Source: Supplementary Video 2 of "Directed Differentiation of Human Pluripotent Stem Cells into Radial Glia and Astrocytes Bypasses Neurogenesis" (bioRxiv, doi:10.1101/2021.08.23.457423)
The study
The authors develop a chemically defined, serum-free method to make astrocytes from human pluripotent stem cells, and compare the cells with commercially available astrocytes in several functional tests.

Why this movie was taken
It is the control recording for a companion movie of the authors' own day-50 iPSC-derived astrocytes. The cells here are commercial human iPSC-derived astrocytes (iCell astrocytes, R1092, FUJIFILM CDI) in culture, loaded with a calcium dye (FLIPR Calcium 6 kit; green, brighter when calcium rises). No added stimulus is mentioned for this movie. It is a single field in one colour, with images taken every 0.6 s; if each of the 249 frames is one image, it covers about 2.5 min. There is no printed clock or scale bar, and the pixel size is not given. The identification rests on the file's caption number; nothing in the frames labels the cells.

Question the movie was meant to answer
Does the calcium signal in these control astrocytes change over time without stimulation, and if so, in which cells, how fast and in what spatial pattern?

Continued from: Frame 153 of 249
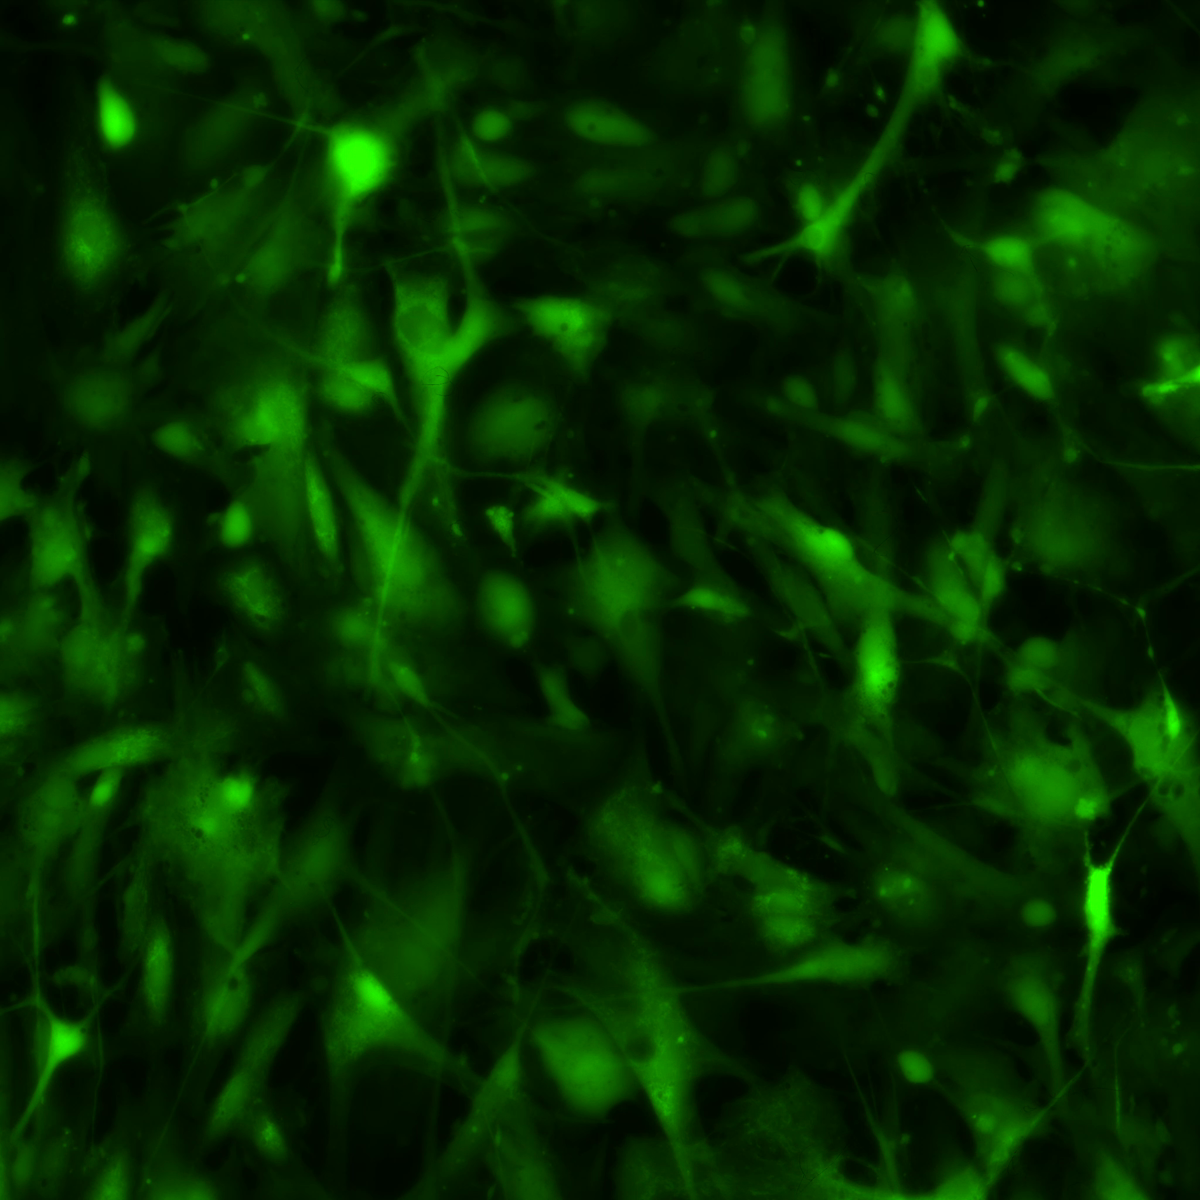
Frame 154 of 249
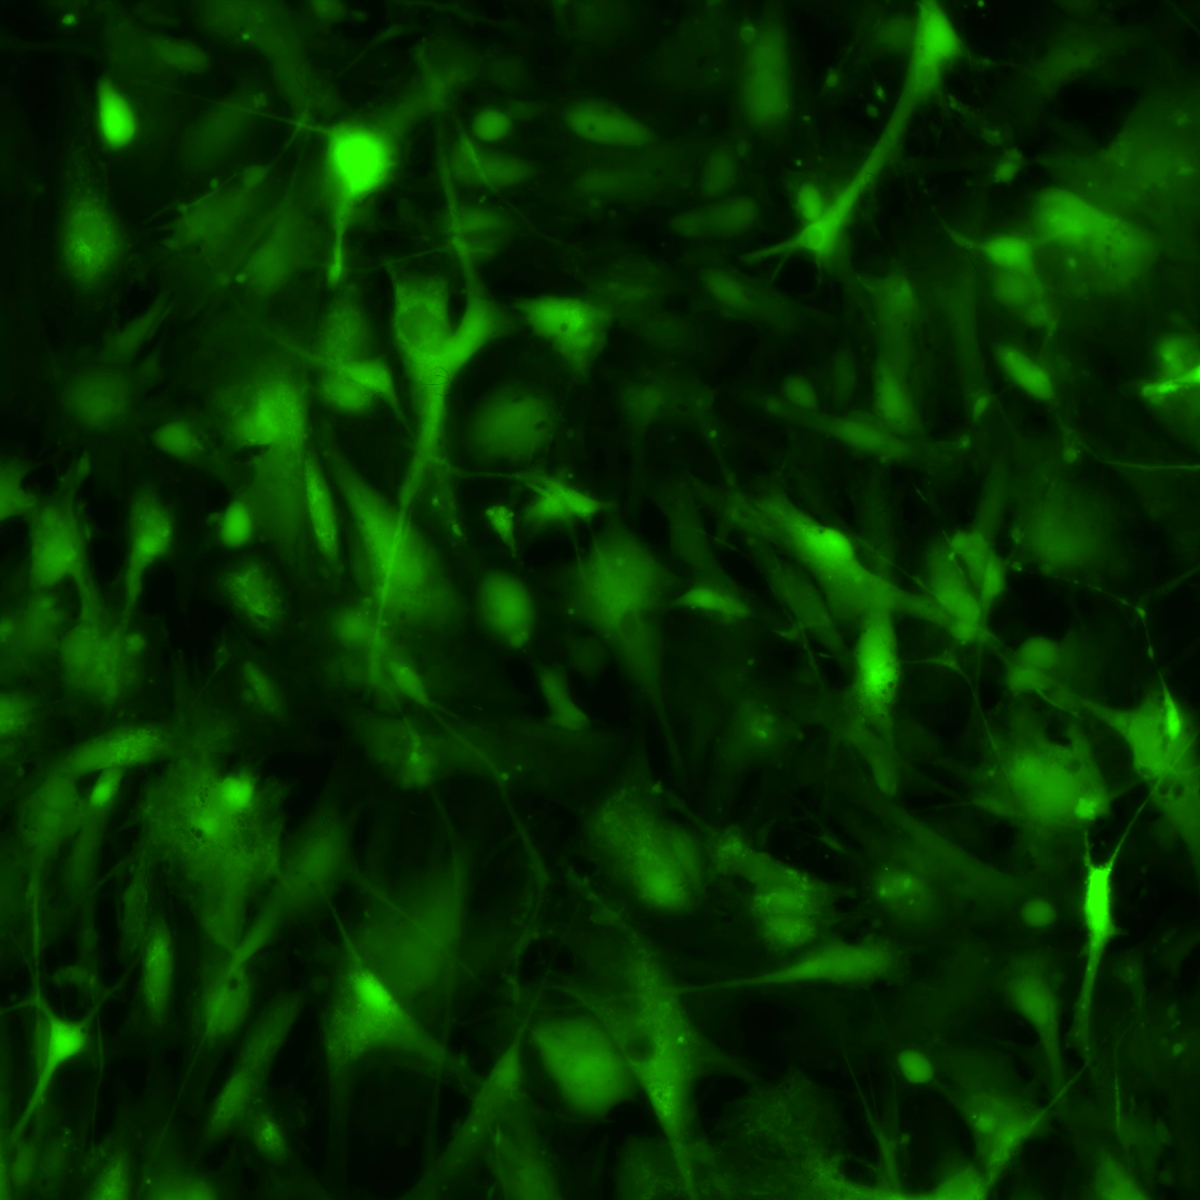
The astrocytes do not visibly change their calcium over this single 0.6 s step, although the whole picture brightens by about 7%. Quiet cells, active cells and the dark gaps between them all rise by the same proportion in one image, and only clipped somata fail to follow. No process in scattered astrocytes could raise everything so uniformly, so this is a change in illumination, exposure or display rather than a shared calcium event.

Beyond it, no cell starts a rise and no signal moves along a process or into a neighbour. The spindle-shaped cell stays near the top of the display range and the Y-shaped cell keeps its nuclear outline. This is what the earlier pace predicts: these whole-cell rises build and clear over several seconds, so release, entry and pumping would shift the signal only slightly in 0.6 s. Comparisons across this moment must allow for the step, which could make a fading cell look level or a level one look raised.

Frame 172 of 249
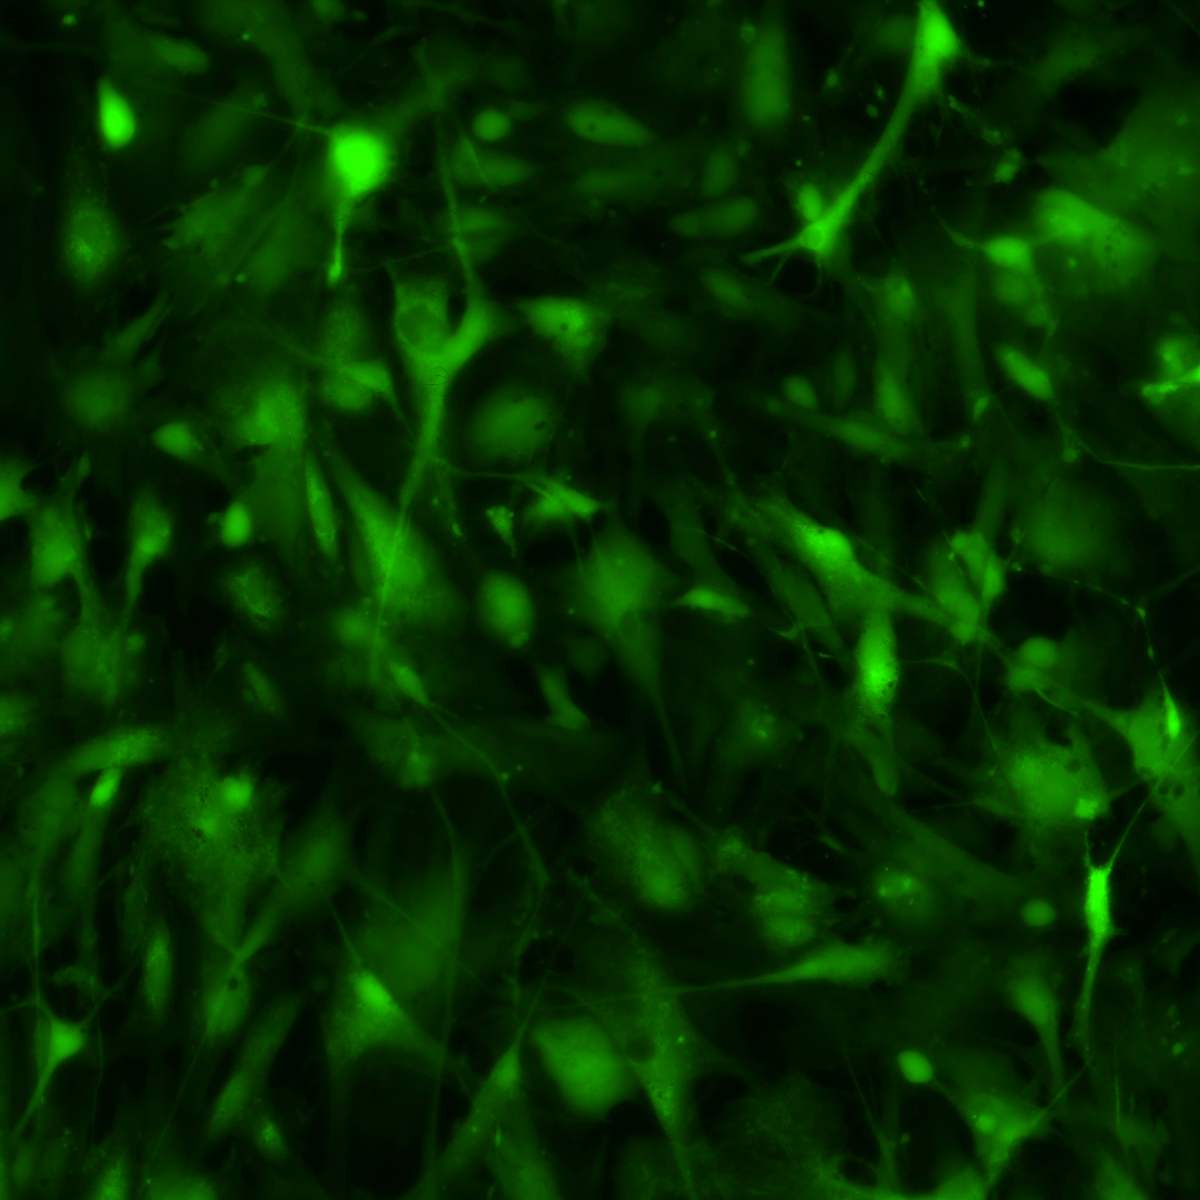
The balance in the culture now tips toward calcium removal. Over about 11 s the spindle-shaped astrocyte starts to recover: its soma drops slightly from the top of the display range and uneven brightness reappears inside it. Its unclipped tapering process peaks about 5 s into the interval and then falls, which dates the turn. The flat cell with the bright central body dims through its arms and centre. The small triangular cell keeps fading in its soma and branches, and the Y-shaped cell, which has kept its nuclear outline, loses signal too.

A few cells go the other way. The tall branched cell near the culture's upper edge keeps climbing slowly through its soma and long body. One small elongated cell tucked under the bend of the curved cell brightens modestly while the curved cell fades slightly, and a small oval cell elsewhere rises slightly. These are probably independent releases, though a local signal between touching cells is possible. Once the brief lamp or display step is allowed for, the spread cell beside the spindle's fork is starting to fade from its plateau. No new steep rise or travelling front appears.

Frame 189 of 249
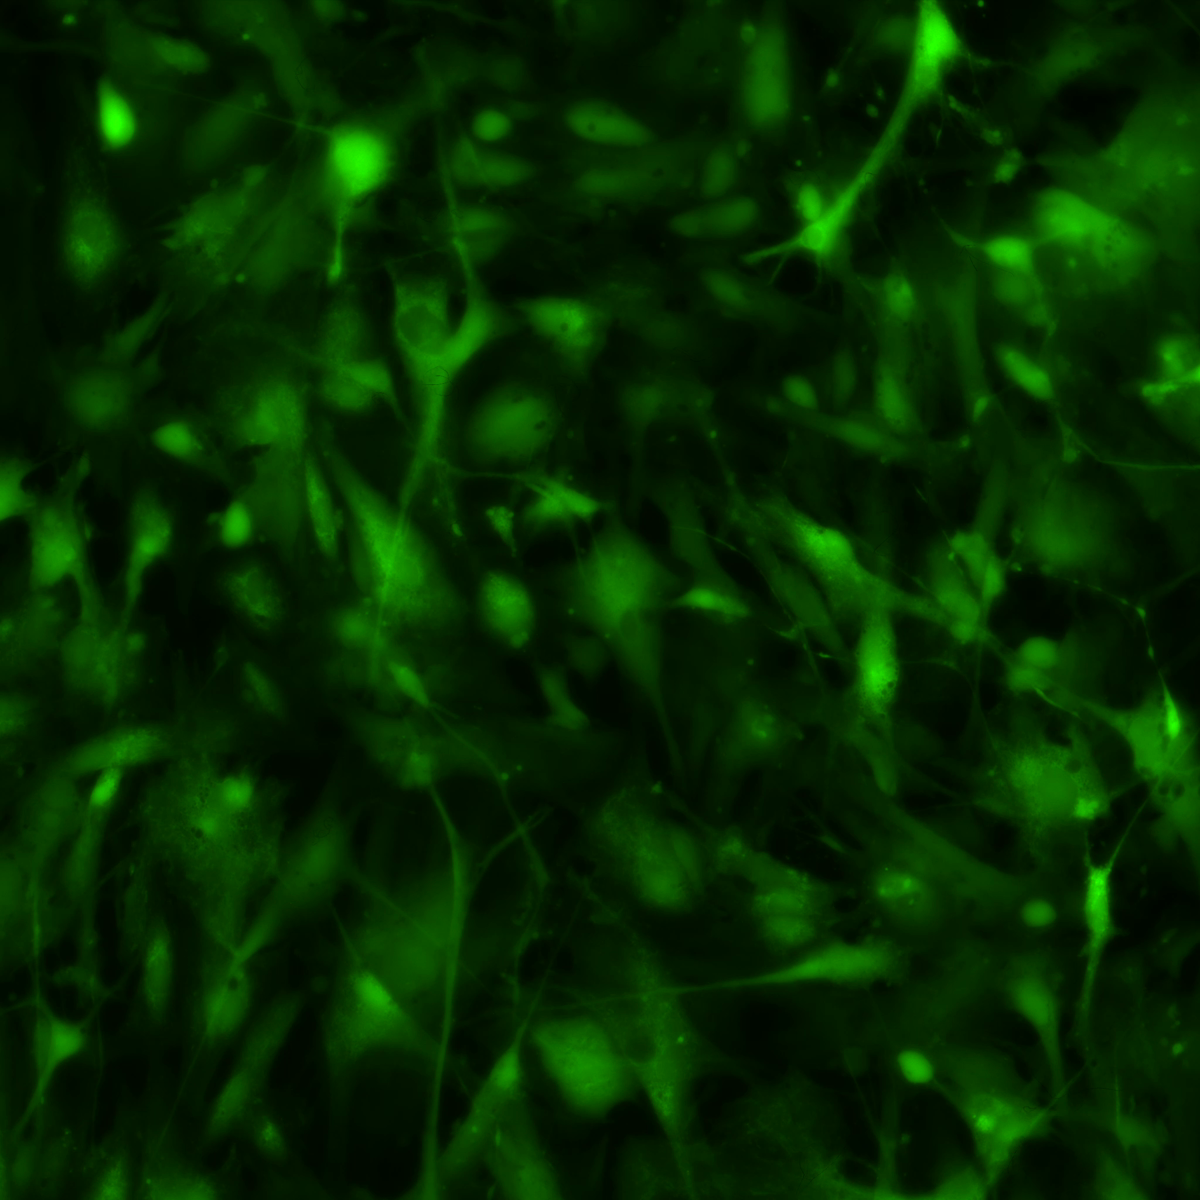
One long, thin astrocyte process now raises its calcium along much of its length, while the larger responders keep clearing theirs. Over about 10 s this process, which runs past the flat cell with the bright central body to the culture's lower edge, brightens gradually, and a side branch also becomes visible. No soma clearly rises with it, so this may be release or membrane entry confined to the process. Its thinness would let a modest calcium influx raise concentration noticeably, but its parent soma may lie outside the field or under other cells. Neighbouring fine processes do not sharpen to match, which makes a focus shift less likely. All parts rise within a few seconds of each other, so no direction of spread can be assigned.

The spindle-shaped cell dims further, as do the small triangular cell, the flat cell's bright centre and the large round soma, so removal exceeds release and entry in each. The Y-shaped cell also continues to fade. The tall branched cell near the culture's upper edge is the exception: its slow climb continues to the end of the interval. The flat cell is fading as the process beside it brightens, which argues against a shared rise; no travelling front appears.

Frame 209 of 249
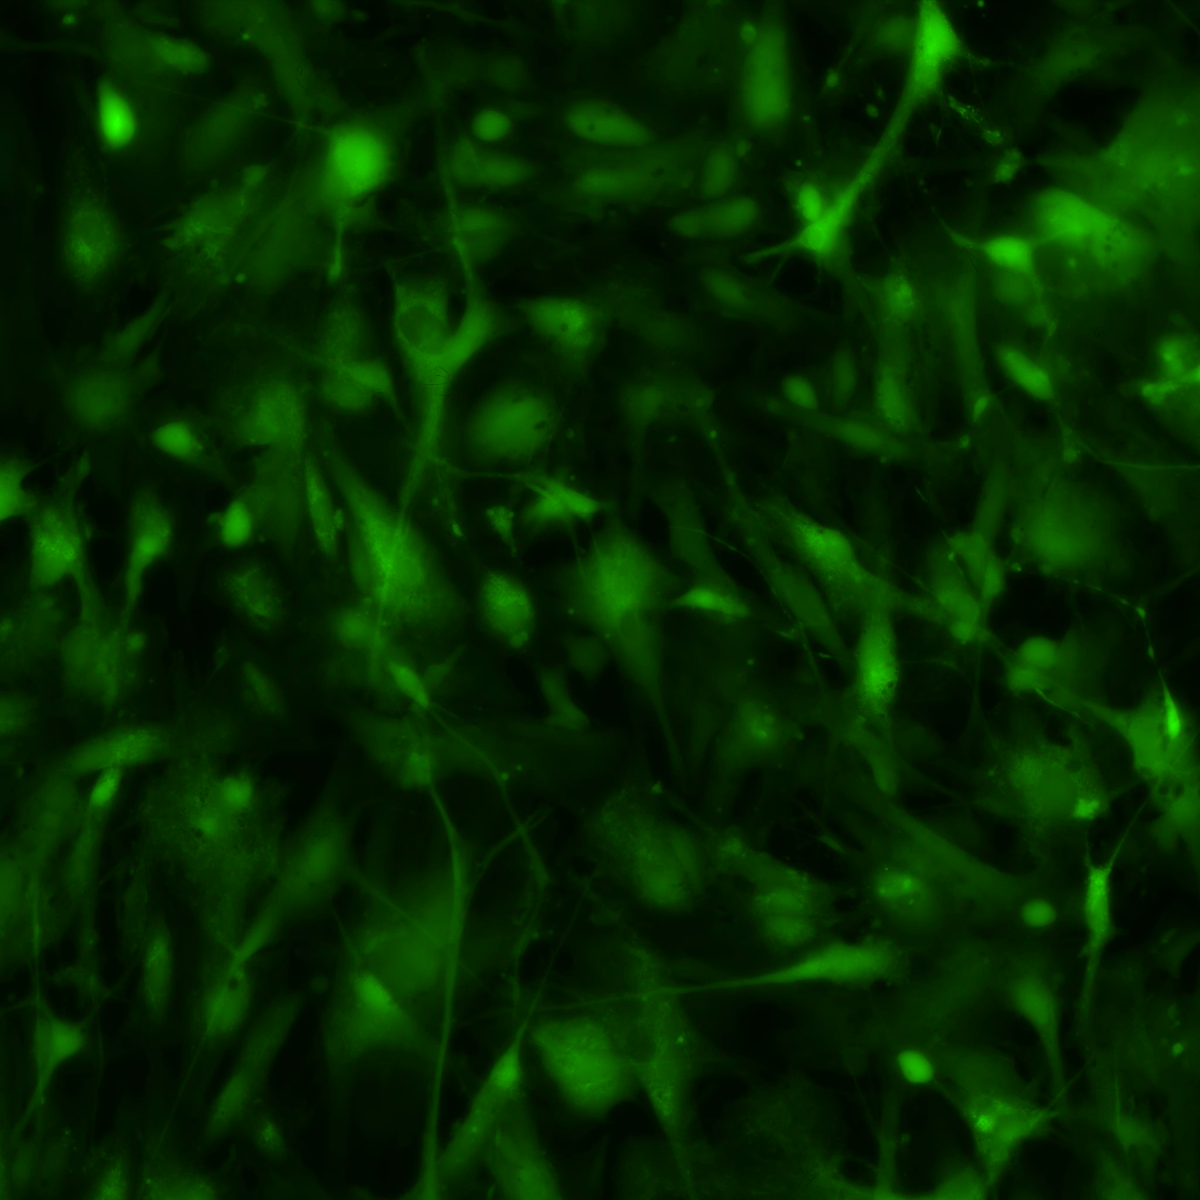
The culture is now mostly in recovery, with calcium removal exceeding release and entry and no strong new rise visible. Over about 12 s the spindle-shaped astrocyte keeps dimming gradually through its soma and tapering process. Its decline has lasted more than 20 s and is still incomplete, which fits slow clearance by ER and plasma-membrane pumps, perhaps with some release continuing. The spread cell beside its fork fades clearly at the same time, ending its own long plateau. The tall branched cell near the culture's upper edge has turned and is falling, and the large round soma and the Y-shaped cell dim as well.

The flat cell's bright centre continues to dim, and the long process beside it stops brightening about 4 to 8 s into the interval, suggesting that calcium influx or release there no longer outpaces removal. Bleaching could add to these losses, but the rounded neighbour of the Y-shaped cell and a flat cell near the middle stay level, so it is unlikely to explain falls of about a fifth in the spindle and spread cells. This lull fits sparse, staggered activity, without a common rhythm or travelling front.

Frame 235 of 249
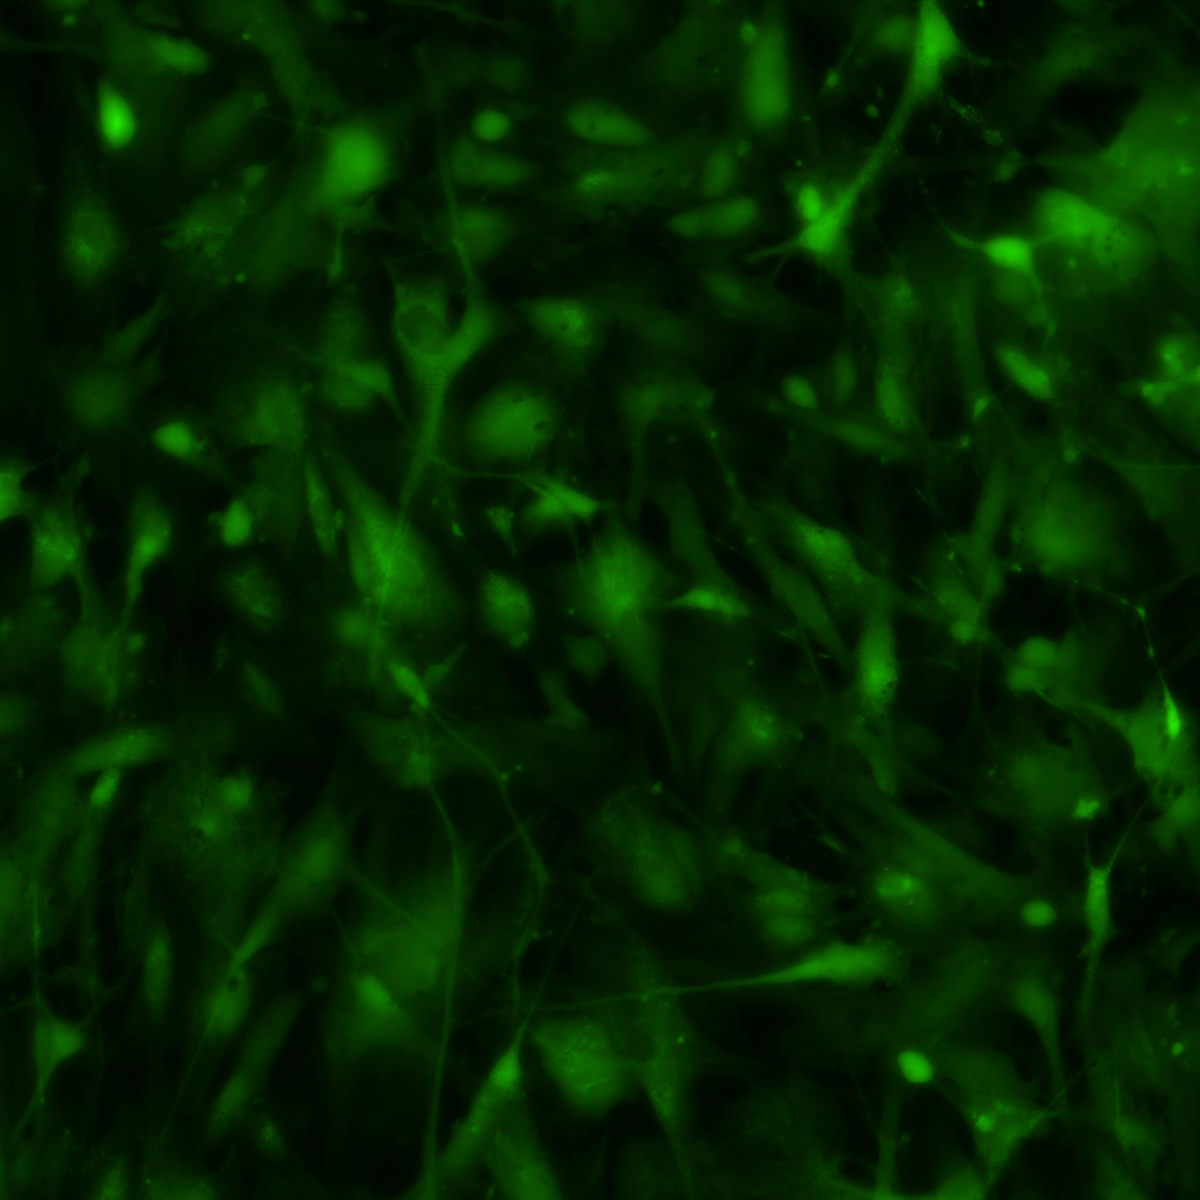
The astrocytes stay in the recovery phase over these roughly 16 s, with no strong new calcium rise. The spindle-shaped cell dims further, and the spread cell beside its fork fades by about a quarter, losing contrast across its flat body. Removal therefore still exceeds release and entry in both, and the spread cell has now returned most of the way to its level before its rise.

The long process beside the flat cell weakens, and its side branch is now hard to follow, so this rise was transient and is reversing. That supports calcium activity in the process more than a static difference in dye, although a slight focus shift could contribute.

The Y-shaped cell, the tall branched cell and the large round soma also lose signal. The rounded neighbour of the Y-shaped cell stays level, so bleaching or dye leak common to all cells can account for only a small part of these falls. The lull may reflect ER stores refilling and IP3 receptors recovering, or simply chance spacing of independent events; the recording cannot distinguish these.

